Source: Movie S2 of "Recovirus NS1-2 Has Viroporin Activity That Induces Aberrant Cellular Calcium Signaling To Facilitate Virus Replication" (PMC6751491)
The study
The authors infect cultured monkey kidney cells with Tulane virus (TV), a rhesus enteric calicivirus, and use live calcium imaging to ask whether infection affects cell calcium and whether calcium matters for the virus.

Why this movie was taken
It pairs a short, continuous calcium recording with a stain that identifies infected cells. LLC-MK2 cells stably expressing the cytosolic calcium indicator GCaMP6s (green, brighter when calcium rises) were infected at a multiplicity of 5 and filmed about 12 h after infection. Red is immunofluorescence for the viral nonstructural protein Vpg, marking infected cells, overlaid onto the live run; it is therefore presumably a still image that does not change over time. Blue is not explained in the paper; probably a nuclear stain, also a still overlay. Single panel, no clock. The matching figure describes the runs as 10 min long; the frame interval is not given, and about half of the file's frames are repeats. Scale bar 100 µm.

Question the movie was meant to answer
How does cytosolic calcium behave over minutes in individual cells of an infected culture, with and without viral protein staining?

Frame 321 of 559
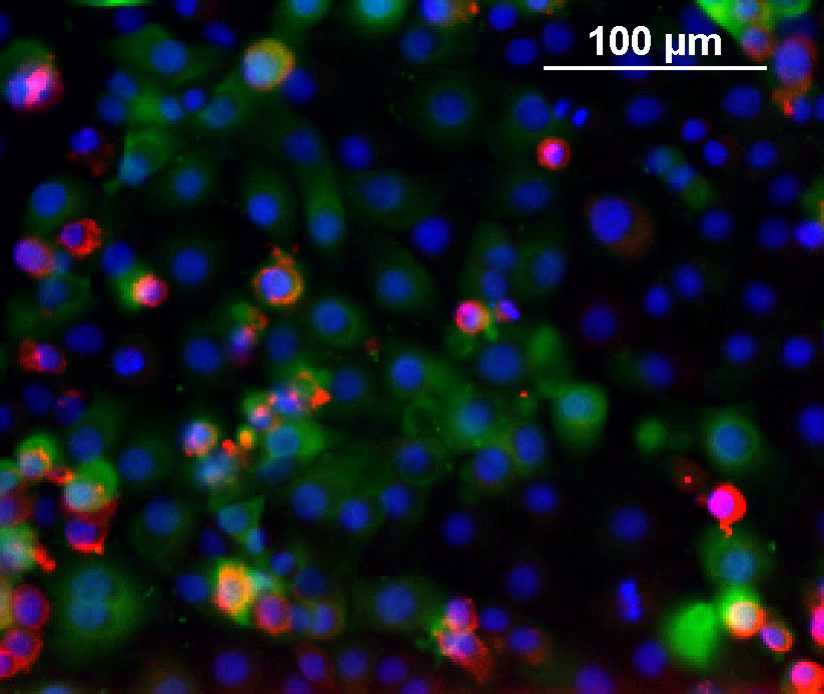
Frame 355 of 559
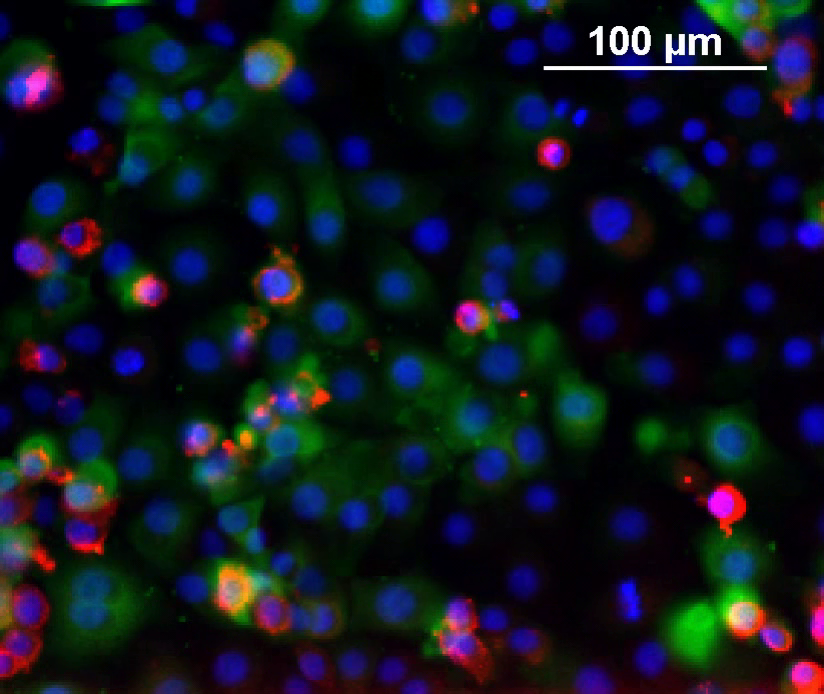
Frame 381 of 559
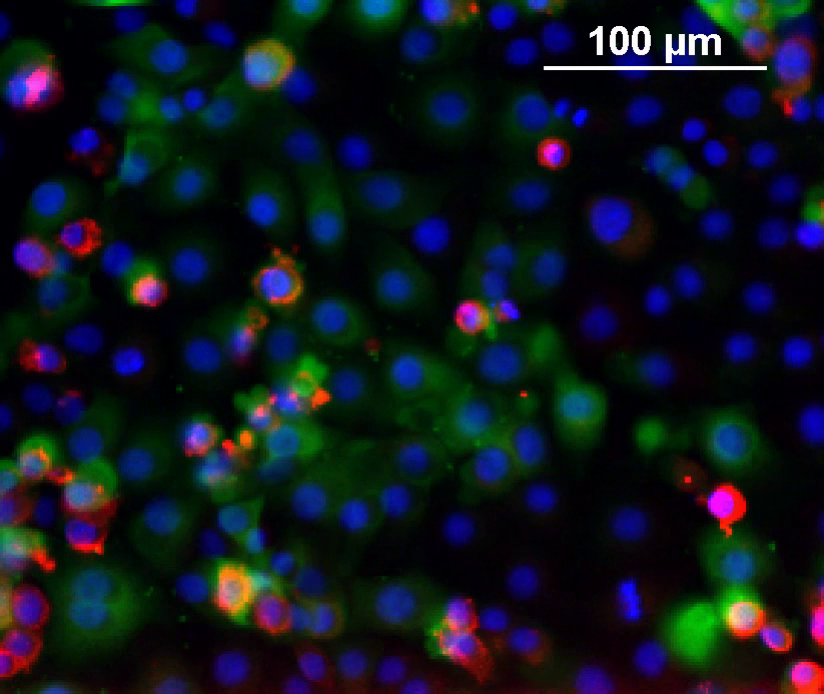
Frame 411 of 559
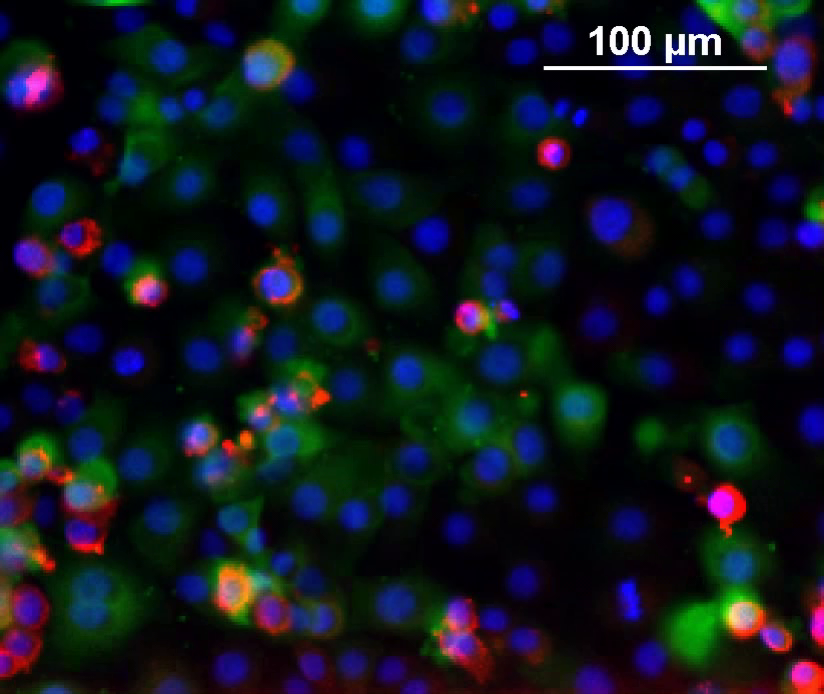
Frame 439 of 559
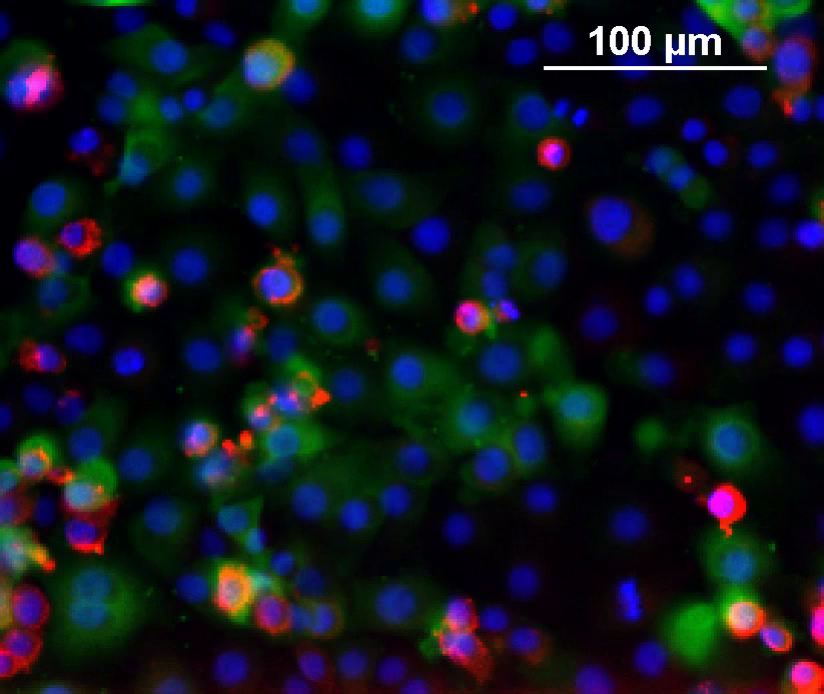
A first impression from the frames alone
Slow climb, abrupt saturating flare, then loss of signal to well below the starting level. GCaMP6s climbs from about frame 345 to nearly twice its level. It more than doubles again within two or three frames near 383, saturates for about ten frames, then falls to roughly a quarter of the brightness the cell had early in the recording. The outline barely changes at the jump. Ordinary pumping should return a cell to its own baseline. Ending far below baseline suggests that the flare accompanied membrane failure and indicator leakage, or that the cell had started with raised calcium that it then cleared. The slow ramp before the jump suggests a threshold process such as calcium-triggered release, sudden channel opening or a pore. This could be the final step of a cell failing in an infected culture, but infection status is uncertain because the cell is cropped and only partly overlaps Vpg.

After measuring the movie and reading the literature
Calcium flare at edge; bursting not shown
One cell cut off by the picture's edge has a real, very large calcium flare and ends dimmer than any other flaring cell measured, but much of that dimming came before the flare or from the cell pulling out of view, and the film contains no test that could show whether it burst.

What is missing comes first: this film has no dye, reference fluorophore or fast mock control, so it cannot show whether the cell's membrane failed. The claim concerns one cell, cropped by the field edge and of undecided infection status, since static Vpg signal touches only its outermost pixels.

Its flare is real. Signal jumps between frames 382 and 384, clips through frame 398, then decays; drift is under 0.15 px and the surroundings are flat. It is the largest of 36 events.

The slow climb before it is partly shape. A dim lobe bulges, then a brighter lobe enters from the edge at frame 347 and grows. Brightness at fixed depth inside the moving edge also rises 1.7-fold, so a true calcium ramp is likely.

The drop to a quarter of the early level is right for a fixed box, but misleading. The box had lost over a third before the ramp, and later the cell edge withdrew and its visible area halved. Across the flare itself, an unbiased edge-following measure falls to 0.77; two cruder ones give 0.90 (biased upward) and 0.67. A simulated loss confirmed which measure is accurate. Complete indicator release is therefore unlikely; a partial leak is untested.

A count both helps and hurts the ordinary reading. Of 28 flares with usable windows, 9 have a slow foot of at least ten frames; the 8 others return to at least 0.8 of their earlier level. This cell is the exception, with the lowest final level of all 28, 0.60 at fixed position. Its rise is also the fastest of six cells compared, while its decay lies within four usable fits from others. One other cell fires two large flares and so survived its first.

My best reading, inferred and about 0.6 likely, is a large calcium transient in a shape-changing cell that was already dimming and partly leaving view. Partial leak and clearance of raised calcium stay open at about 0.15 each.

The authors describe such spikes; Fig. 1G plots seven other cells of this field, not this one. Nearest in print, lysis with GCaMP loss and, under one drug, rapid calcium rise then lysis are described for rotavirus. Calcium raised in expanding blebs is published too; a bleb-first flare is the most novel reading left, but the same region was already brighter early in the film. The long movies opened are too slow to test any of this.

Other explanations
Membrane failure with indicator leak: ~0.15. For: lowest final level of 28, fastest rise compared, published GCaMP loss on rotavirus lysis. Against complete release: indicator remains at 0.67-0.90 of pre-flare level by three measures. Partial leak untested. No halo was seen (left strip 0.65 before, 0.79 at the flare, 0.2 after), but the background is clipped near zero, so that test is weak.
Started with raised calcium and cleared it: ~0.15, may combine with the best reading. For: depth-matched level fell before the flare, 73.3 to 44.8 (relative edge) or 50.3 to 35.5 (absolute edge). Against: thickness, focus and bleaching give the same; no ratio indicator.
Second cell or lobe sliding in at 347 carries the flare: ~0.1. For: brightness first appears at the edge. Against: upper lobe also rises 45 to 103 within 1-2 frames, though blur from the clipped lower lobe may contribute.
Drift, splice, focus or compression as the cause of the jump: <0.03.
Threshold calcium release or channel opening: mechanism untested.

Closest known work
Nearest opened: PMC6658527 (passages), rotavirus in MA104-GCaMP cells: large calcium spikes in infected cells; late lysis with loss of GCaMP signal; KB-R7943-treated infected cells show a rapid calcium rise then lysis. Same: viral calcium spikes, and the first reader's flare-then-loss idea. Differs: rotavirus, drug, one-minute sampling. Left as new: only a seconds-scale example in one cropped Tulane-infected-culture cell, with loss unproven.
PMC6751491 (source, passages and Fig. 1): same cells and virus; this cell unplotted.
PMC7817837 (passages): GCaMP6s higher in expanding blebs than other cytoplasm, via STIM-Orai1; uninfected DLD1 cells, with a reference protein.
PMC2753316 (passages): blebbing and apoptosis in murine norovirus infection; no calcium flare in passages retrieved.
PMC6294780 (passages): calcium influx before permeabilisation in pyroptosis, macrophages with PI.
Abstract only, not opened: PMC13083957 (calcium in expanding blebs); PMC12172428 (Tulane virus and store-operated entry).

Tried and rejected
My first depth-matched ratio (0.90) was biased upward by its absolute threshold; a simulation showed this and an unbiased version gave 0.77. My claim that at least three cells repeat the pattern was narrowed by a 28-event count: the foot repeats (8 others), the low end does not. Cell (310,256), a visible two-step example, flares at 515, too late for the follow-up window, and its trace ends below its start. Fixed ROI as a measure of leak: confounded by motion. Halo test: insensitive. Red overlay for infection: static red only at x>=818, undecided. Long movies: too slow. First event script ran out of memory, redone.

